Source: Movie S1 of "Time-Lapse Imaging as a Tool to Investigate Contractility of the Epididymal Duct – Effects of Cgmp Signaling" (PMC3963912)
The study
The authors dissect short pieces of the epididymal duct from adult Wistar rats, keep them alive ex vivo at 34°C, film them, and follow wall position over time with virtual sections through the image stack. They use this to study the smooth muscle layer around the duct epithelium and to test drugs acting on cGMP signalling.

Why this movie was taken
It is the basic recording of an untreated duct segment, with no drug described. The piece is from the caput (label in frame), held at its two ends and otherwise floating in medium. Imaging is transmitted light in greyscale, with no stain or fluorescent marker, at 100× or 200× (which one is not stated). Single panel; the paper refers to the duct wall and to intraluminal contents between the walls. One frame per second; the printed clock (m:s) runs from 00:00 to 01:39. No scale bar is visible in the frames supplied.

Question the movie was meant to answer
Does the wall of an untreated, isolated duct segment move or stay still over time, and if it moves, where, when and in what pattern?

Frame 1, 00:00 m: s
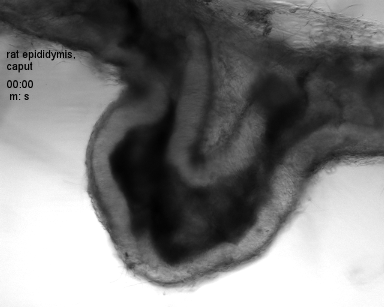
This loop of caput epididymal duct is a muscular tube that carries sperm while they mature. Its thick, pale wall is mostly tall columnar epithelium, which conditions the luminal fluid. The thin, darker rim outside should be the smooth muscle coat with some connective tissue, though without a stain the two cannot be separated. The lumen is dark because its dense contents, presumably sperm in fluid, block the transmitted light.

Sperm leaving the testis cannot yet swim effectively, so the duct has to move them. In other work, caput smooth muscle contracts spontaneously as calcium enters its cells, and cGMP signalling generally relaxes it. Cut off from the body's nerve supply and given no drug, this segment tests whether the wall can generate movement itself. With only its ends held, the loop is free to bend as well as narrow.

At the start the lumen is open and filled around the bend, with epithelium lining both the outer curve and the tight inner curve, so no constriction closes it off here. The lumen's edge is uneven on the descending limb and near the tip, which could reflect local muscle tone, a fold or uneven contents. One frame cannot distinguish a resting wall from one caught mid-contraction.

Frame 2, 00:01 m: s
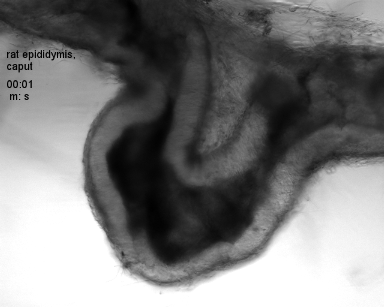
The duct wall begins to move within the first second. The free loop swings toward its descending limb, and wall and lumen shift together, while the attached tissue at its base stays put, so this is not the whole preparation sliding. In the descending limb the outer wall and the inner curve move by similar amounts, so the lumen there is carried along without clearly narrowing.

The ascending limb behaves slightly differently. Its outer wall moves inward while the facing inner epithelium near the base does not retreat, leaving the lumen there a little narrower. Smooth muscle shortening in this limb is probably pulling on the tethered loop, and fluid displaced from it could help swing the rest. The epithelium would then be deformed passively, since muscle is the likely force generator.

Two frames cannot show whether this is a contraction starting, a relaxation ending or partly drift in the medium. A travelling constriction is not yet visible.

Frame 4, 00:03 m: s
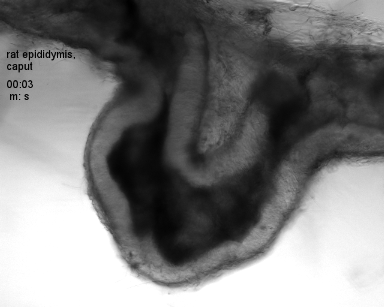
A narrowing that began in the ascending limb now appears in the descending limb, as a peristaltic wave would do. At 00:02 the ascending lumen is still somewhat tight, while the upper descending lumen and its slit-like exit at the base are slightly wider than before, and the upper descending wall bulges a little further outward. By 00:03 the ascending lumen has reopened, and the upper descending lumen and its exit have become narrower than at 00:01. Ring-like smooth muscle shortening, handed from one stretch of wall to the next, would produce this order: contents are pressed ahead, distending the next stretch before it contracts in turn.

The swing of the loop reverses with it. The tip barely moves until 00:02, then swings toward the ascending limb by 00:03, while the inner wall near the base still leans the other way. These opposing movements make simple drift unlikely. The narrowing is only a few percent of the lumen's width, so the lumen stays open. Paler texture near the tip shifts toward the descending limb with the squeeze and is back by 00:03, so lasting transport is not shown.

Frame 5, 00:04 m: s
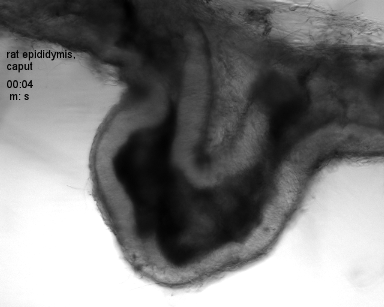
The descending limb now catches up with the tip while its lumen is still squeezed. Over one second its outer wall, its lumen and the facing inner epithelium all shift toward the ascending limb, including the upper part that still leaned the other way at 00:03. The tip and ascending wall move less, and the far base hardly at all. The swing has therefore passed from the free end toward the descending base, and the loop folds tighter: the connective tissue pocket between the two arms of the inner bend is compressed.

The upper descending lumen and its exit have hardly reopened since 00:03 and are still slightly narrower than at 00:02, while the ascending lumen is wide again. The contracted stretch of muscle thus probably lies in the descending limb now, with the ascending limb already relaxed behind it. Shortening along one side of the tube may add to the bend. The pale texture near the tip keeps its place against the wall, so the contents there mostly ride with the duct.

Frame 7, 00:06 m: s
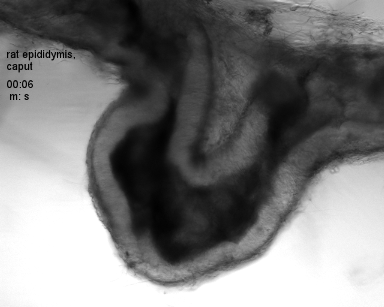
The duct relaxes after its first squeeze, and the free loop swings back toward its descending limb. This drug-free segment has now changed direction twice in about six seconds. The return starts gently and is mostly made in the second after 00:05. The tip and lower descending wall travel furthest, the upper descending wall less, and the attached tissue at the base hardly at all, so the loop pivots about its tether. The fold of the inner bend opens slightly, undoing the earlier compression.

The upper descending lumen and its exit widen slightly toward their resting width, as expected when the muscle there lets go. The outer wall of the ascending limb moves inward again, but its lumen stays about as wide as at 00:04, unlike the clear narrowing at 00:01. That limb is therefore being carried rather than squeezed, and elastic recoil with relaxing muscle probably drives this return. One back-and-forth cannot establish a regular rhythm.

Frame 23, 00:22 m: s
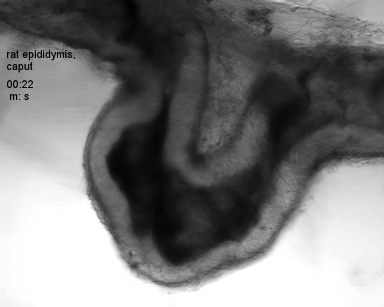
The isolated duct sends a squeeze along itself again and again without a drug, so its movement was not just a brief response to handling. Since 00:06 three more cycles have begun, about six to six and a half seconds apart. In each, the ascending lumen narrows first, as the loop nears its limit toward the descending limb. One to two seconds later the upper descending lumen and its exit narrow, as the loop swings back.

The latest cycle follows this order. From 00:16 the loop drifts toward the descending limb; the ascending lumen is tight at 00:20–00:21, and the upper descending wall reaches furthest near 00:21. By 00:22 the tip has turned back while that upper wall still leans the other way, and the descending lumen has tightened. A wave of smooth muscle contraction passing round the bend explains the lag seen at 00:03 better than one periodic pull on a passive loop, which would not narrow the lumen in sequence.

The tissue recovers between waves, with no sustained constriction. The pale luminal texture near the tip shifts toward the descending limb with each wave and returns, so the contents surge but no net advance is shown.

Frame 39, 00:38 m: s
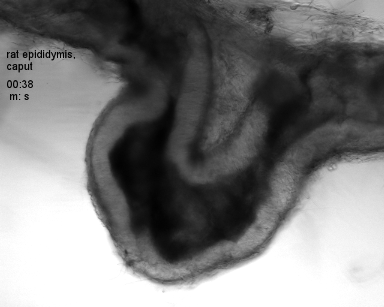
The duct has settled into a regular train of travelling squeezes, which supports pacemaker-like activity in duct muscle. At 00:38 the free loop is swinging toward its descending limb and lies almost where it did at 00:32. The lag seen at 00:22, with the tip turning back before the upper descending wall, recurs at 00:34, two cycles of a little over six seconds later.

The cycle is lopsided. Tip, descending wall and inner epithelium swing toward the ascending limb mostly in one second, between 00:34 and 00:35, then return more slowly from 00:36. The quick stroke comes as the contraction leaves the ascending limb, whose lumen is tightest at 00:33, and reaches the descending limb, whose lumen is tightest at 00:35. Most of the slow return is probably relaxation with elastic recoil; its last part coincides with the next narrowing of the ascending limb, which presses contents ahead and bulges the descending wall outward.

Both limbs reopen between waves and their epithelium keeps its resting thickness, so no sustained change in tone is evident. The wave reaches the ascending limb first, so its pacemaker may lie in that limb or in attached duct beyond it.

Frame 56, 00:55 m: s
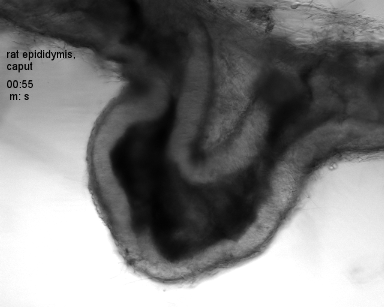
The duct keeps up its train of contractions over three more cycles, and the rhythm quickens slightly, from about six seconds between strokes to just over five. It does so without added stimulus and cut off from central nerves, as expected of a myogenic pacemaker, although nerve endings left in the wall cannot be excluded. The strokes here are among the smallest so far, so shorter rests may leave less time for the muscle to recover.

The order of contraction is preserved. In the latest cycle the ascending lumen is tightest at 00:50. The upper descending wall reaches its outward limit at 00:51, as the tip begins to turn, and the descending lumen and its exit are tightest at 00:52. The tip makes most of its quick stroke toward the ascending limb by 00:52, while the upper wall needs until 00:53, and both return more slowly. Excitation spreading between coupled muscle cells from the ascending to the descending limb fits this sequence.

Between waves the lumen regains its width, so no lasting change in tone is evident. A paler patch in the lumen near the tip shifts toward the descending limb with each squeeze and falls back. If it marks the contents, these waves rock or mix them here more than they advance them.

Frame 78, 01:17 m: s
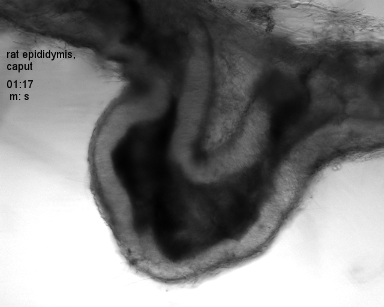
The duct pauses longer than at any earlier point and then contracts harder. After strokes near 00:57 and 01:04, the next does not come until 01:13, a gap of about nine seconds where five to seven had been usual. During the pause the loop creeps through a long, slow return and is almost still around 01:08–01:10. The pacemaker has probably missed or delayed an event. The tip's stroke after it is over a quarter larger than the two before, as expected if a longer rest lets muscle calcium stores refill or excitability recover more fully.

The order of contraction is unchanged. The ascending lumen is tightest at 01:12, as the tip reaches its outward limit. The upper descending wall holds until 01:13, and its lumen is tightest at 01:14, when both wall and tip have swung toward the ascending limb. The upper wall makes almost its whole stroke in one second, and one frame per second is too coarse to time the wave precisely. By 01:17 the loop is on its slow return and has not yet reached its 01:11 position.

Both limbs reopen after the squeeze, so resting tone looks stable. The paler luminal patch is pushed toward the descending limb at 01:12 and returns, so net transport remains unshown.

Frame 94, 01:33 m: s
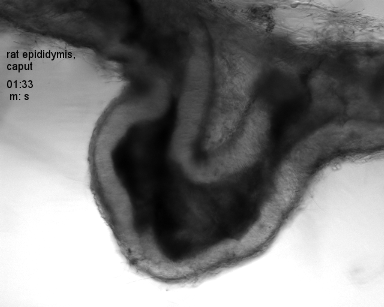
The duct's contractions continue at a slower rate than early on, while each wave keeps its form. Six seconds after 01:27 the loop is only about halfway through its return, so this cycle must last longer than six seconds. The quick strokes at 01:13–01:14 and 01:28–01:29 are about 15 seconds apart, with one between them near 01:20, giving cycles of roughly seven and eight seconds. The long pause before 01:13 was therefore followed by a slower rhythm, not by a return to six seconds.

The wave still enters from the ascending limb, whose lumen is tightest at 01:27. The tip has started back by 01:28 while the upper descending wall moves slightly further outward, then both swing toward the ascending limb by 01:29, when the descending lumen and its exit are tightest. The return fills the added time, so smooth muscle is probably taking longer to recover or to reach its next firing threshold. Cooling or ordinary beat-to-beat variation could also explain this.

The strokes stay larger than most of the early ones, and the lumen reopens between them, so contraction is not visibly weakening and resting tone appears stable. The pale luminal patch again surges toward the descending limb and returns to its place near the tip.

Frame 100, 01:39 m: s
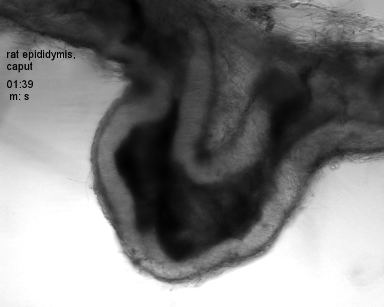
The duct sends one more spontaneous wave round the bend, and its timing fits the slower rhythm. The ascending lumen is tightest at 01:35. The upper descending wall reaches its outward limit at 01:36, about eight seconds after the matching point at 01:28, compared with roughly six seconds early on. The tip has turned by 01:36 while that wall still moves outward, and makes nearly its whole stroke toward the ascending limb by 01:37, when the descending lumen and its slit-like exit are tightest. The upper wall needs until 01:38, then starts back as the lumen reopens.

The longer wait is again mostly in the slow return, so smooth muscle probably still shortens briskly but takes longer to become excitable. Cooling could do this, as could natural variability.

The untreated segment therefore moves by rhythmic, shallow peristaltic squeezes that travel from the ascending to the descending limb and swing the loop as they pass. The pale luminal patch shifts with the squeeze and returns near its place at the tip, so net transport is not shown. The wave's starting point could still lie in attached duct out of view.

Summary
The caput duct is an epithelial tube wrapped in thin smooth muscle. Without a drug, and cut off from central nerves, that muscle probably produced 15 waves of contraction in 99 seconds. Each was a shallow travelling squeeze. The ascending lumen narrowed first, by about 7 percent. One to two seconds later the upper descending lumen, after widening slightly, narrowed by about 4–5 percent, and its slit-like exit at the base by about a sixth. As each wave passed, the free loop swung quickly toward the ascending limb, the tip ahead of the upper descending wall, then returned more slowly.

Strokes came about every five to seven seconds until 01:04. A gap of about nine seconds followed, to 01:13, and then intervals of seven to eight. The slowing was therefore fairly abrupt. The lumen reopened after every wave, so resting tone looked stable.

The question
The untreated wall moves. The tip and descending limb swing furthest and the base least, once per contraction. The pattern is peristaltic: narrowing runs from the ascending limb round the bend to the descending base, for example 00:01 to 00:03 and 01:35 to 01:37. A faster recording of the same loop by the same authors shows the same order in four successive waves, each taking about three seconds. The kymograph line follows only the swing of one wall and hides this. Work by the same group also describes regular peristaltic contractions of the epididymal duct that move sperm [PMC3765674].

Three things stay open. One frame per second cannot time the wave closely. The pacemaker could lie in the ascending limb or in attached duct out of view. Which limb leads toward the testis is not labelled, so the wave cannot be called forward or backward along the tract.

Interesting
Longer rests are followed by larger strokes. Across 14 intervals, stroke size at the tip rises with the wait before it, and the largest stroke follows the nine-second gap. Fuller recovery of calcium stores or excitability could explain this. I am fairly confident of the relation, less so of its cause. Pacing at set intervals with calcium imaging would test it.

The rhythm shifts after 01:04: one long interval, then slower cycles. A missed pacemaker event, a switch between pacemaker sites or cooling could cause this. Longer recordings with temperature logging would help.

The contents surge without visibly advancing. Paler texture near the tip shifts toward the descending limb with each squeeze, then falls back, and keeps nearly the same place through all 15 cycles. The squeezes may be too shallow to carry dense contents, or the slit-like exit near the descending base may resist outflow. That exit widens and narrows with each wave, so it is not rigid; it could be a fold, a muscular constriction or duct turning out of focus. The texture could also belong partly to the far wall, so labelled sperm or beads in the lumen would be the better test.

